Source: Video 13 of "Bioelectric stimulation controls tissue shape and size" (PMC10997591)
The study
The authors apply direct-current electric fields to hollow epithelial tissues, mainly cysts of MDCK-II dog kidney cells grown in gel, film them live, and ask how the field affects tissue size, shape and cell movement.

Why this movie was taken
In cysts the basal cell surface faces outwards. MDCK domes, grown on a flat substrate and surrounded by a cell monolayer, have the opposite orientation (basal surface facing inwards), so they were used to test whether the response depends on which surface is exposed to the field. These domes had no drug treatment. The cells are an RFP-E-cadherin line, but this is 10x phase contrast in a single panel, so no fluorescence is shown. The field points to the right (9 mA); an on-screen label gives its state, and it is off in the first and last frames. Clock 0 to 480 min, 10 min per frame. Scale bar 200 µm.

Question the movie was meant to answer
Do the domes and the surrounding monolayer change when the field is applied, and if so, how?

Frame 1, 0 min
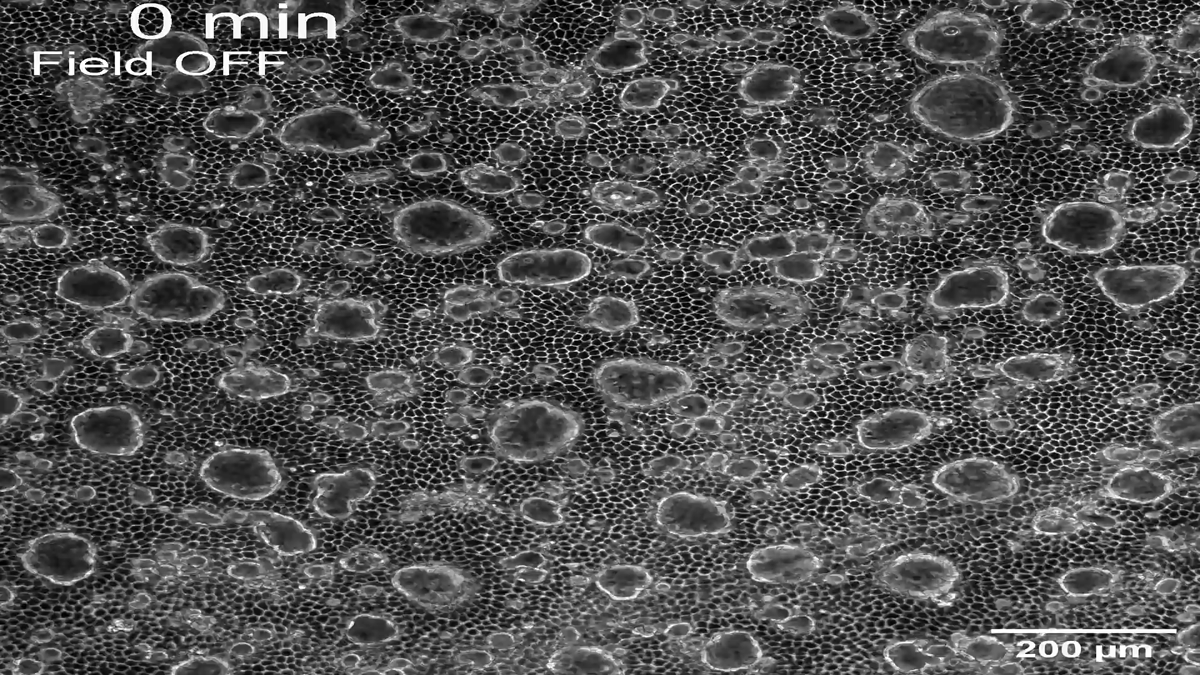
MDCK cells are kidney tubule cells that, once confluent, work as a polarised transporting sheet. Tight junctions seal the cells together, and the basolateral Na⁺/K⁺-ATPase drives net salt uptake from the apical medium. Water follows by osmosis and is trapped against the impermeable substrate, and its pressure peels patches of the sheet off as domes. Dome size therefore reflects a balance between ion pumping, leak through junctions, tension in the stretched roof and adhesion at the rim.

Before the field is applied, this system is established and actively transporting. Small polygonal cells fill the surface without obvious gaps, and scattered among them are many blisters, from little more than a cell across to about 100 µm. Their roofs look smooth and blurred, as expected for cells lifted above the focused monolayer, and bright rims mark where the sheet bends down to its attached neighbours. A few have crumpled, textured tops and are probably partly deflated; in other work, domes spontaneously leak and refill. Some of the smallest rings could be rounded cells rather than domes. Neither the domes nor the monolayer show a consistent rightward or leftward bias.

The field could alter ion and water transport, inflating or draining domes, or steer cell migration (electrotaxis). Because the basal surface here faces the enclosed fluid, opposite to cysts, the domes test whether the response depends on which surface meets the field.

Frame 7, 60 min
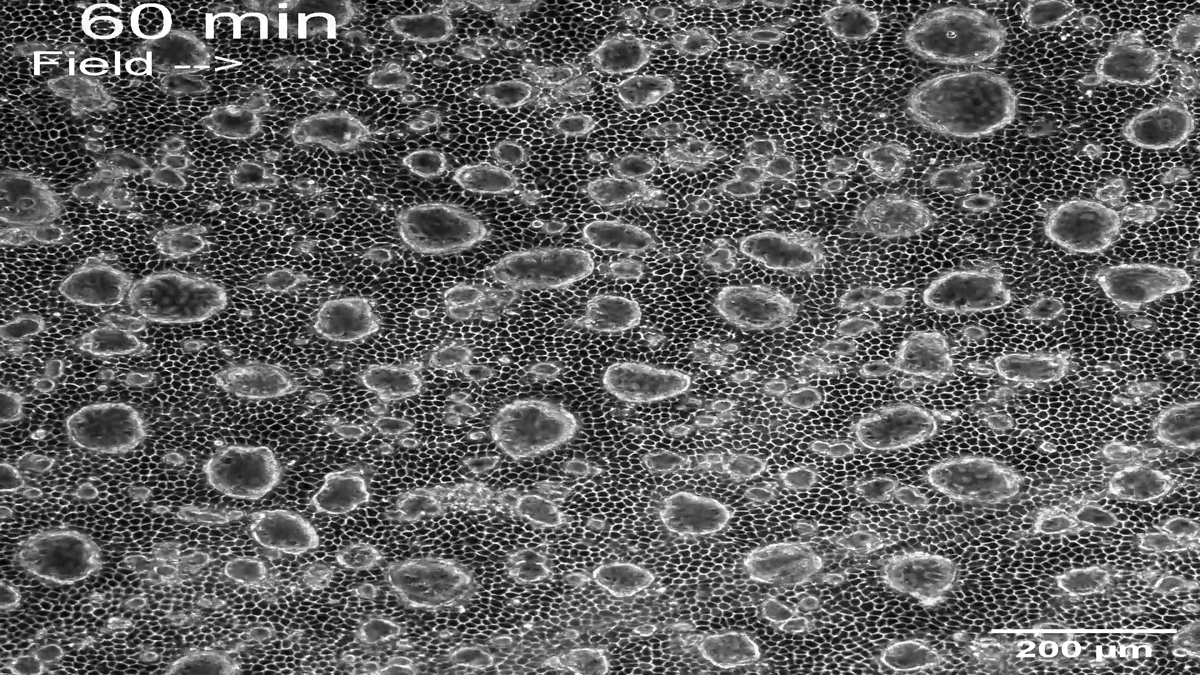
Nearly all of this hour is the tissue's own baseline, because the field is off through 50 min and its label first appears at 60 min. Individual domes gain and lose fluid independently: over the first 50 min roughly as many large domes enlarge as shrink, and their typical size does not change. In the left half, one large irregular dome holds its size for about 30 min, then shrinks and wrinkles; a smaller dome below it shrinks over a similar period. Meanwhile a two-lobed neighbour rounds up, and a cluster right of centre merges into one dome, probably as the attachments between adjoining fluid pockets give way. A small crumpled dome left of centre more than doubles its smooth roof and becomes round, supporting the idea that such roofs can refill, whereas a larger crumpled one near the centre stays slack and contracts by 60 min.

Opposite changes in neighbours argue for local events, probably brief junctional leaks or rim reattachment against continuing salt and water transport, rather than a tissue-wide change in pumping. The monolayer remains continuous, with no directional flow. Any field effect must therefore exceed this dome-to-dome turnover, and one field-on frame is too early to judge it.

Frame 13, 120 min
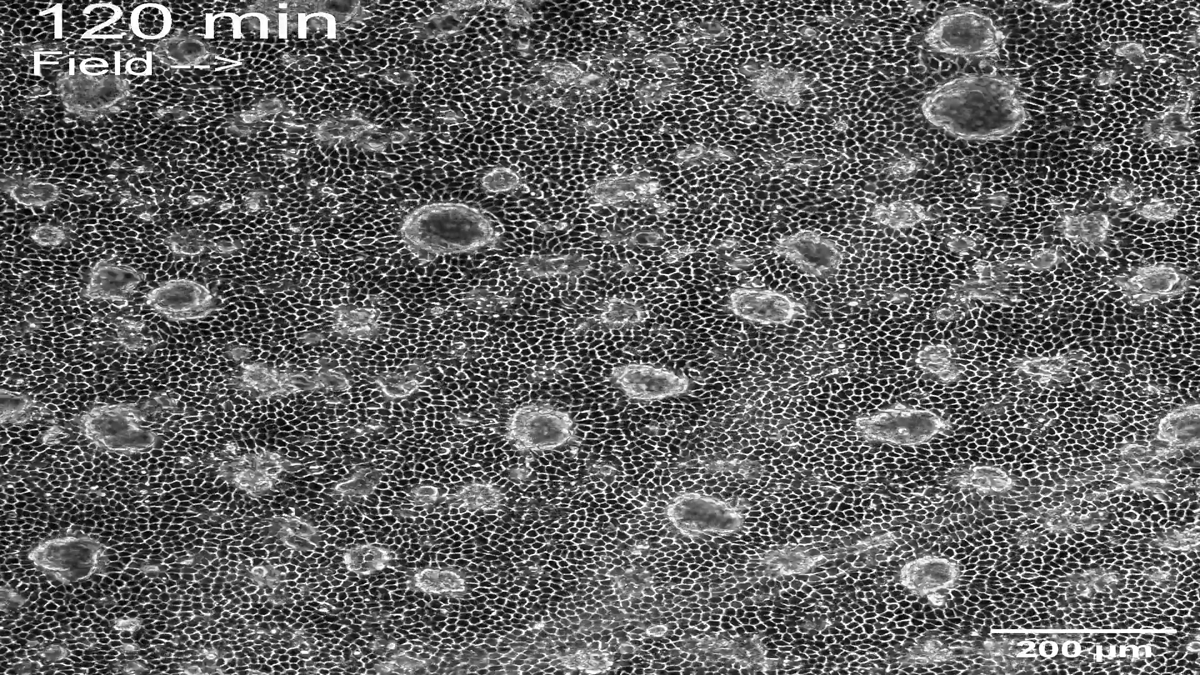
With the field on, the domes lose fluid across the whole tissue. Before, neighbours swelled and shrank independently; now about nine in ten large domes shrink within 50 min, which exceeds baseline turnover and points to a shared cause. Smooth, taut roof area is already down by about a fifth at 70 min, by nearly half at 80 min and by about three quarters at 120 min. Many small domes fade within 20-30 min, and larger ones follow at staggered times: near the right side, one crumples within 10 min while a round neighbour stays taut until about 100 min, then wrinkles. Only a few large domes, including one near the top right, keep most of their size, perhaps because they hold more fluid.

Collapsed roofs leave puckered cell patches that gradually settle into a still-continuous sheet, so gross rupture is unlikely. The field probably reduces net salt and water uptake, reverses it, or makes junctions leakier; volume alone cannot separate these.

The whole sheet also starts to move along the field. It is still at 60-70 min, creeps at about 7 µm/h by 70-80 min and reaches about 21 µm/h by 120 min, some 10 µm in all. Such a gradual, field-timed start after an hour of stillness fits collective electrotaxis.

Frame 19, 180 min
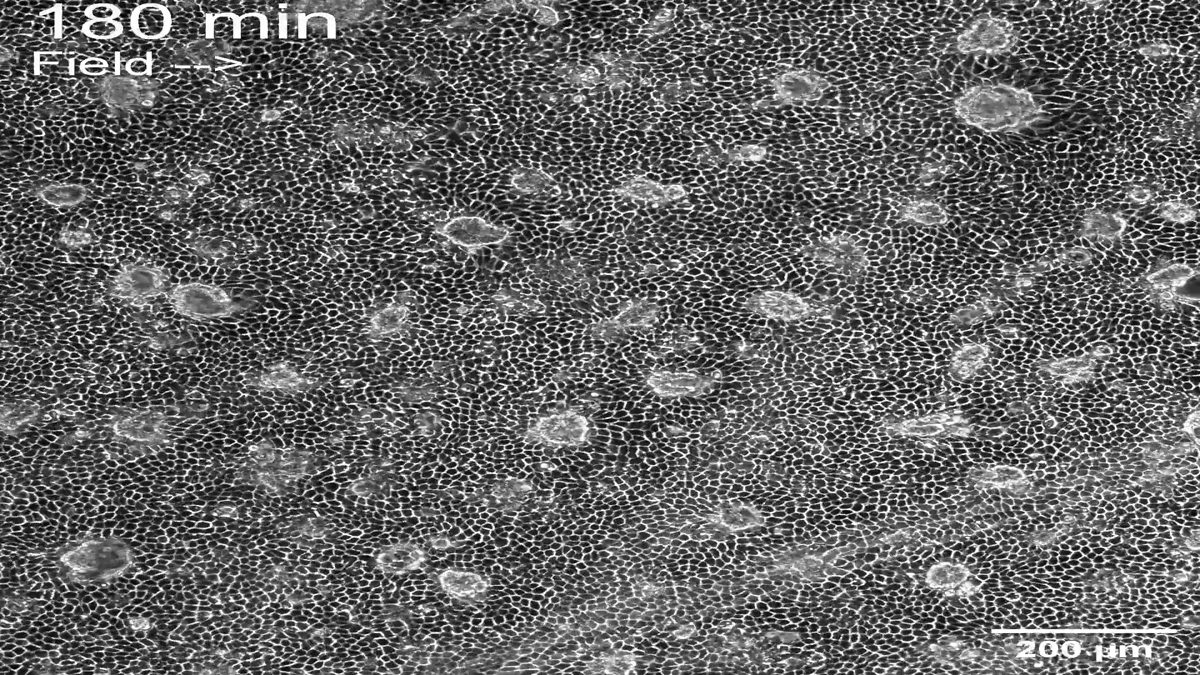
Two responses continue together: the domes keep draining, and the tissue moves faster along the field. The largest dome, near the top right, first swells slightly, then from about 160 min shrinks and crumples within 20 min, so its size only delayed collapse. A large dome left of centre falls between 130 and 140 min, probably through a sudden leak. Lower right, one roof collapses on its left while a taut pocket persists at its right end until about 170 min, then flattens. One small left-hand dome smooths and refills around 150 min before wrinkling again, so fluid uptake is not wholly abolished; leak or reduced net transport probably outweighs it.

The monolayer, its surviving domes and its flattened patches all shift along the field, about 24 µm on average and 19-30 µm locally, as speed climbs from about 21 to 26 µm/h. A faint oblique line under the lower-right part of the sheet, present from the start and probably a mark on the substrate, keeps its place while the cells pass over it. The cells are therefore truly crawling over their substrate, with domes carried by the attached, still-continuous sheet. Deflation and migration may share a trigger, but these frames cannot show that.

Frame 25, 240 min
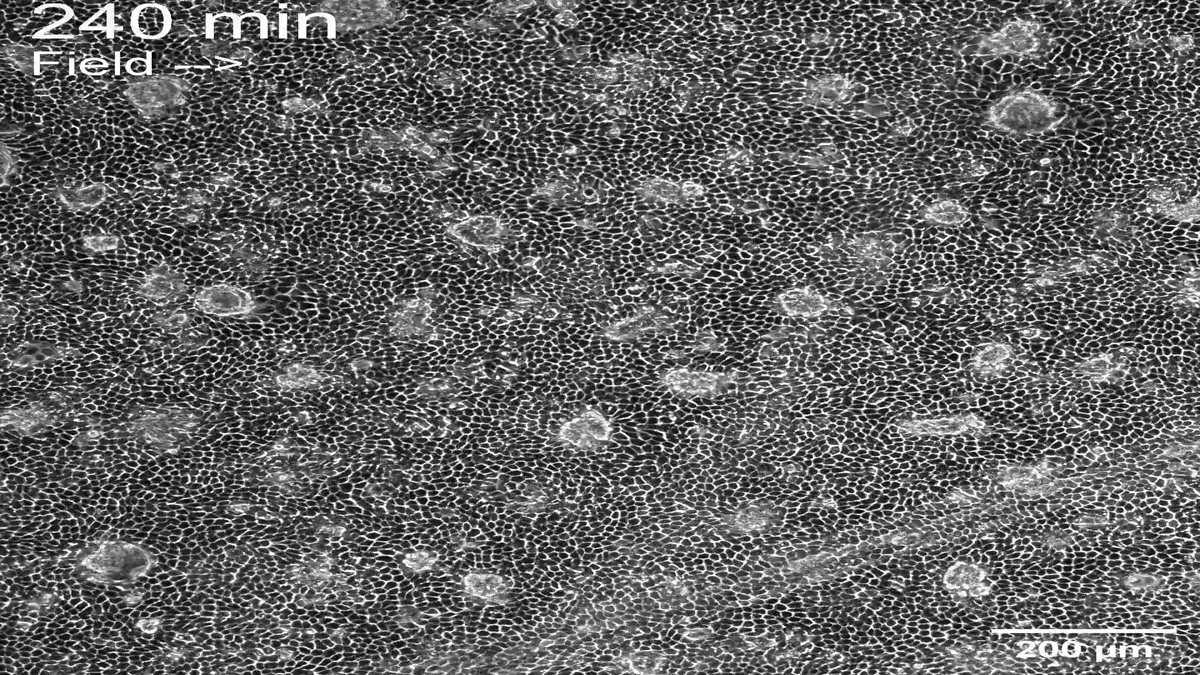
The tissue keeps migrating along the field but begins to slow, while its domes, mostly already slack, lose the last of their fluid. The sheet still advances about 21 µm this hour, yet its speed falls from about 25 µm/h at the start to 16-18 µm/h at the end, with the field label unchanged. This probably reflects adaptation: in other work, MDCK sheets also slow during a constant field, on a time scale of about two hours (PMC10896364). The cells remain a continuous sheet, now packed less regularly than at rest, as expected for cells on the move, and a dome enters at the upstream edge.

The largest dome contracts further into a slack mound, and a dome at mid-left becomes compact. Several others flatten into puckered patches. Some fluid still accumulates: one central dome inflates a smooth pocket at its downfield end from about 210 to 220 min and loses it by 230 min, and a shallow blister appears beside a collapsed dome near the upper right. Persistent uptake with brief retention favours leak outweighing transport, though reduced pumping could contribute. Drainage slows probably because little fluid and pressure remain, since no dome-wide refilling is evident.

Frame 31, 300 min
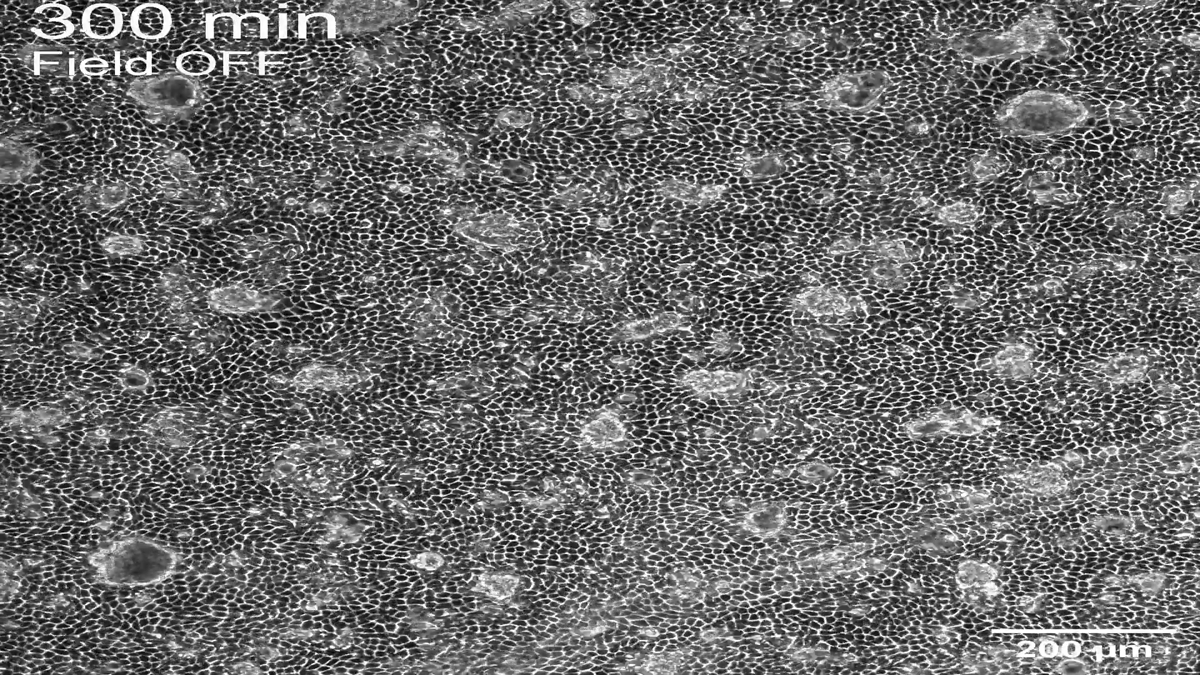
A few domes begin to refill while the tissue is still migrating in the field, so net fluid balance starts to swing back toward uptake before the field is removed. The largest dome, near the top right, widens steadily from about 250 min, and the lower-left dome swells into a smooth, taut blister. By 290-300 min a dome near the upper left has smoothed out, a crumpled patch below centre has lifted, and small new blisters have appeared in the sheet. The recovery is small, bringing taut roof area back to only about a tenth of its level before the field, and uneven: the dome left of centre wrinkles and flattens late in the hour, and an upper central one slackens.

The field is labelled off only at 300 min, so most of this is not a switch-off effect. The cells may adapt by resealing junctions or raising salt transport.

Migration fades over the same hour, from about 19 to 12 µm/h, with a total advance of about 15 µm. Fluid loss and migration are therefore weakening together, as if the tissue were adapting to the field, although a gradually weaker field would look the same. Because both change at once, this hour cannot separate migration from drainage.

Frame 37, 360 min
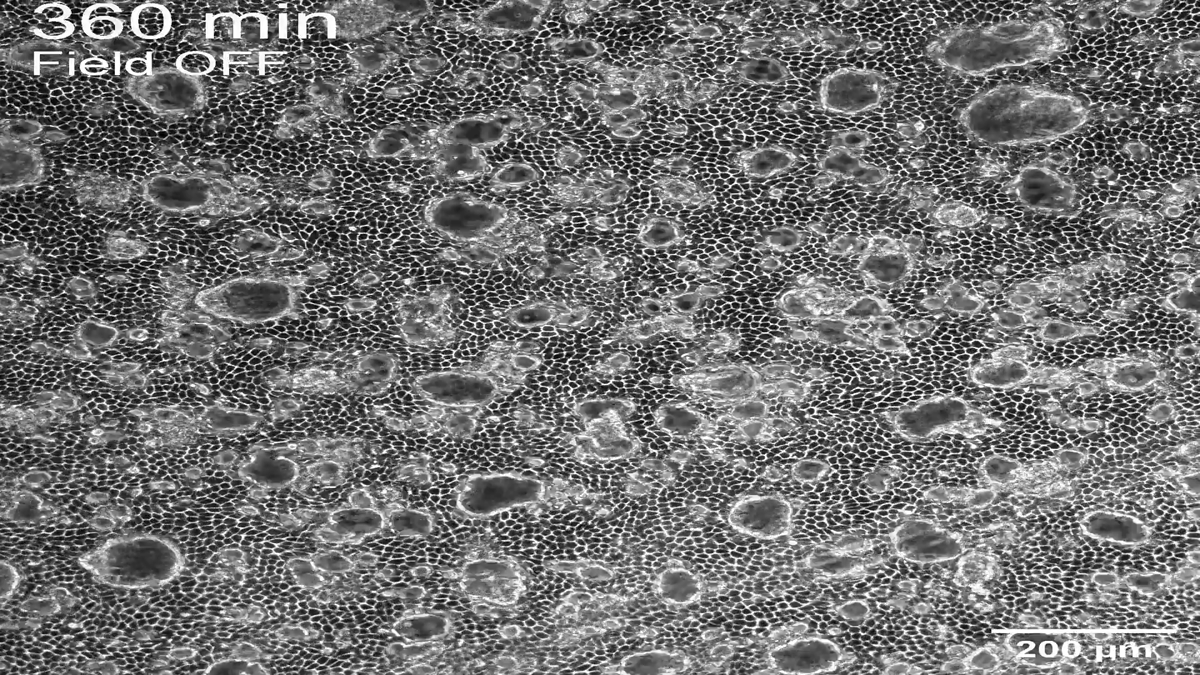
With the field off, the tissue swings to net fluid uptake and domes fill across the whole sheet. The change spreads over tens of minutes: a few roofs darken and smooth by 310-320 min, many more by 330-340 min, and dozens of taut blisters stand by 360 min, restoring roughly two thirds of the taut roof area present before the field. Some rise from puckered, collapsed patches, probably where adhesion was already weak, others from sheet that had looked flat. The largest dome, near the top right, widens from about 85 to 125 µm, mostly through a smooth new pocket on its upfield side. A few patches near the centre stay crumpled, so recovery is uneven.

Refilling this fast suggests that existing pumps and resealing junctions suffice, though relaxing traction as migration stops could also help the sheet lift. Refilling that began under the field was therefore only a partial adaptation; removing the field probably accelerates it.

Migration stops sooner than the domes fill: the sheet still creeps forward at about 9 µm/h until 310 min, halts by 320 min, then slides back almost uniformly at about 5 µm/h, some 3-4 µm by 360 min. The slow retreat probably releases strain stored while the cells pulled along the field, and the halt ties forward migration to the field.

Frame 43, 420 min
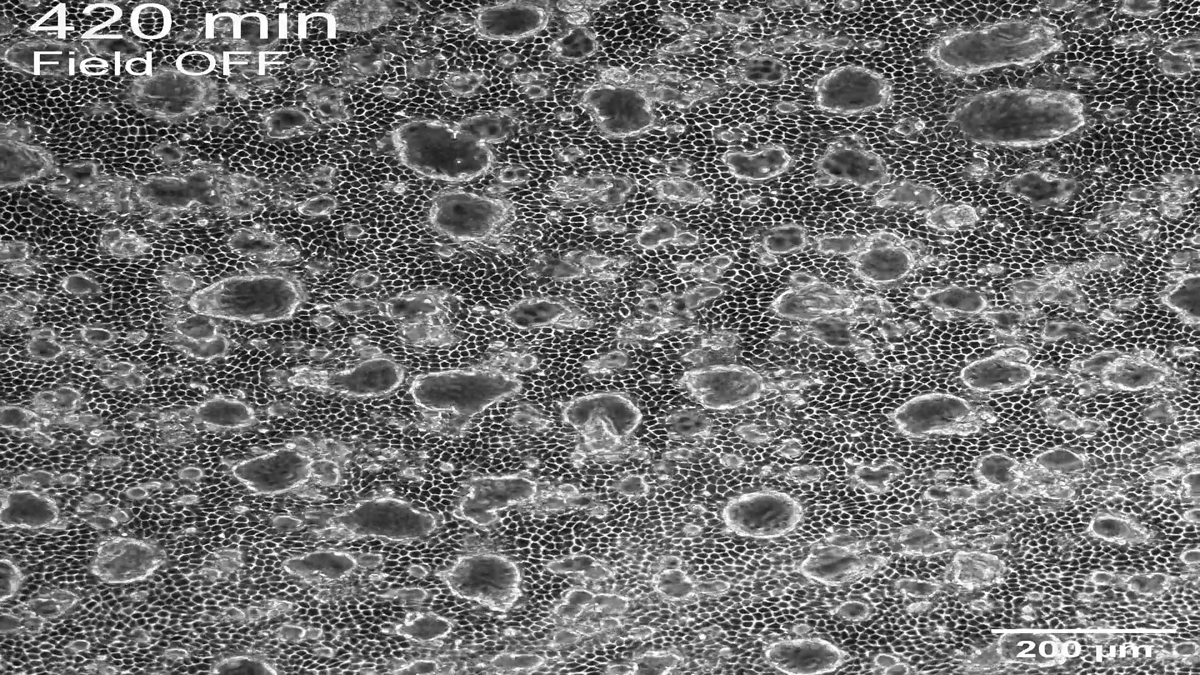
With the field off for about two hours, the sheet leaves its shared refilling phase and returns to dome-by-dome turnover, now with many well-filled domes. Net filling continues until about 380-390 min, then levels off. Some domes keep gaining fluid: a multilobed cluster in the upper left-centre merges from about 380 min into one dome roughly 100 µm wide, and two neighbours at lower left fuse by about 390 min, probably as the attachments between adjoining pockets peel away. A new smooth dome rises at upper centre, and the crumpled central one inflates on one side while its other side stays folded. The largest dome gains about a fifth in roof area by 390 min and then holds.

Others drain meanwhile. The lower-left dome slackens and shrinks, one below centre collapses to about half its taut area from 390 min, and a small central dome fills until about 390 min and nearly flattens by 420 min. These opposite fates beside one another resemble the pre-field baseline, suggesting that steady uptake again meets local leaks, perhaps in overstretched roofs.

The slow slide back upstream ends by about 370 min, after which dome centres stay in place and the sheet migrates in neither direction.

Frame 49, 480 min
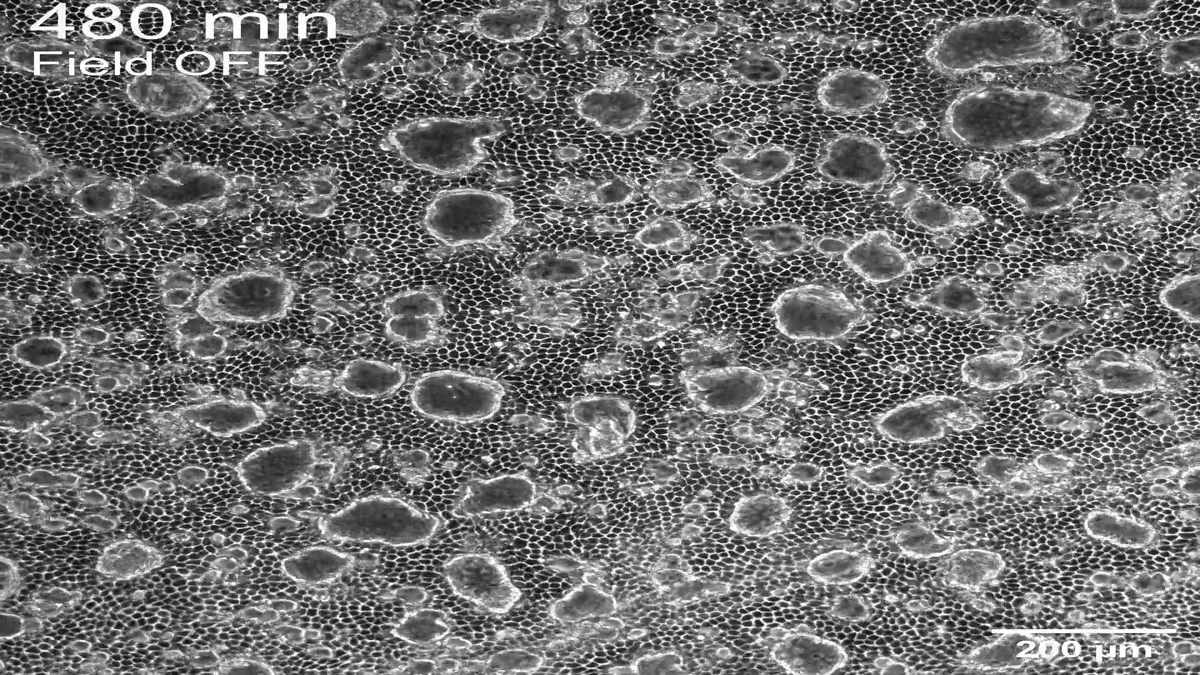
The sheet ends the movie in dome-by-dome turnover with many filled domes, so salt and water uptake is sustained three hours after the field stopped, and total taut roof area is back to its level at the start. Right of centre, a crumpled roof starts to fill by 440-450 min and becomes a smooth dome 90-100 µm across; the dome below the upper-left cluster tightens, and an irregular one left of centre rounds up as pressure evens its rim. Losses remain local and often faster: the upper-central dome swells until 440 min, shrinks within 10 min, then partly refills, while a round lower dome drops between 450 and 460 min. This slow-fill, fast-drop pattern supports brief leaks that reseal, although the leaks themselves are not visible.

Dome centres hold position, so the sheet neither resumes migration nor returns upstream. Overall, field-associated drainage and migration were both reversible without visible breakdown of the sheet. Both had already weakened under the field, but migration ended within 20 min of switch-off whereas the domes took an hour or more to refill; whether transport or junctional leak changed remains unresolved.

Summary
MDCK cells form a sealed sheet that moves salt, and with it water, from the apical bath to the basal side. The fluid trapped there lifts patches of sheet into domes, whose size reflects uptake against leak, roof tension and rim adhesion. Before the field (0–50 min), domes filled and drained independently and the sheet showed no directional flow. Once the field was on, from 60 min, most domes shrank; taut roof area was down by about three quarters at 120 min and nearly gone by 240 min, leaving puckered patches in a continuous sheet. Migration along the field began at 70–80 min, peaked near 26 µm/h at 150–180 min and slowed to about 12 µm/h by 300 min, carrying domes and patches about 55 µm by 240 min and 70 µm in all. A few domes began refilling at about 250 min, with the field still on. After switch-off (label at 300 min), migration stopped within 20 min, the sheet slid back 4–5 µm by about 370 min, and domes filled across the tissue by 360 min. From then to 480 min, dome-by-dome turnover returned, and taut roof area ended at its starting level.

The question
Yes: both change. The movie answers clearly that domes lose fluid and the surrounding monolayer migrates along the field, and that both effects reverse or end once the field is removed. Compare 0 with 120 and 240 min for drainage and displacement, and 240 with 360 and 480 min for refilling without further advance. In the first 50 min about as many large domes grew as shrank; in the first 50 min of field about nine in ten shrank.

It answers the orientation question only partly. Drainage here is opposite to the swelling of cysts under a field in another movie of the study. Yet other movies at the same current show a dome rising from flat sheet, and domes swelling when treated with the PI3K inhibitor LY294002; their captions stress slow migration near the dome. So the field does not inevitably empty a basal-facing cavity, and vigorous migration may favour drainage here. Without a measure of transport or leak, the mechanism stays open.

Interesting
1. Drainage and migration both faded under the field: the sheet lost half its peak speed by 300 min, and refilling began at about 250 min, though only to about a tenth of the original taut area. In other work, MDCK sheets also slow in a constant field, with an adaptation time of about two hours (PMC10896364). I am confident of the timing, less so of the cause, since the field itself might weaken. Test: record the field, step it up at 240 min, and add tracer leak and ouabain.

2. Drainage was visible slightly before movement: taut roof area had dropped by about a fifth at 70 min and nearly half at 80 min, when the sheet had moved less than 1 µm. Fluid balance may respond faster than net migration, or cells may change traction and junctions before they advance. Confidence is moderate at 10 min per frame. Test: minute-scale imaging of dome height, traction and cell velocity, with and without LY294002.

3. A faint oblique line at lower right is present from 0 min and stays put while the cells travel about 70 µm across it. It is probably a mark on the substrate, and it shows that the sheet really crawls. The later 4–5 µm slide back may be stored strain relaxing. Confidence is high for the crawl, low for the recoil, which is too small to check against the line. Test: traction microscopy with fixed beads through switch-off.

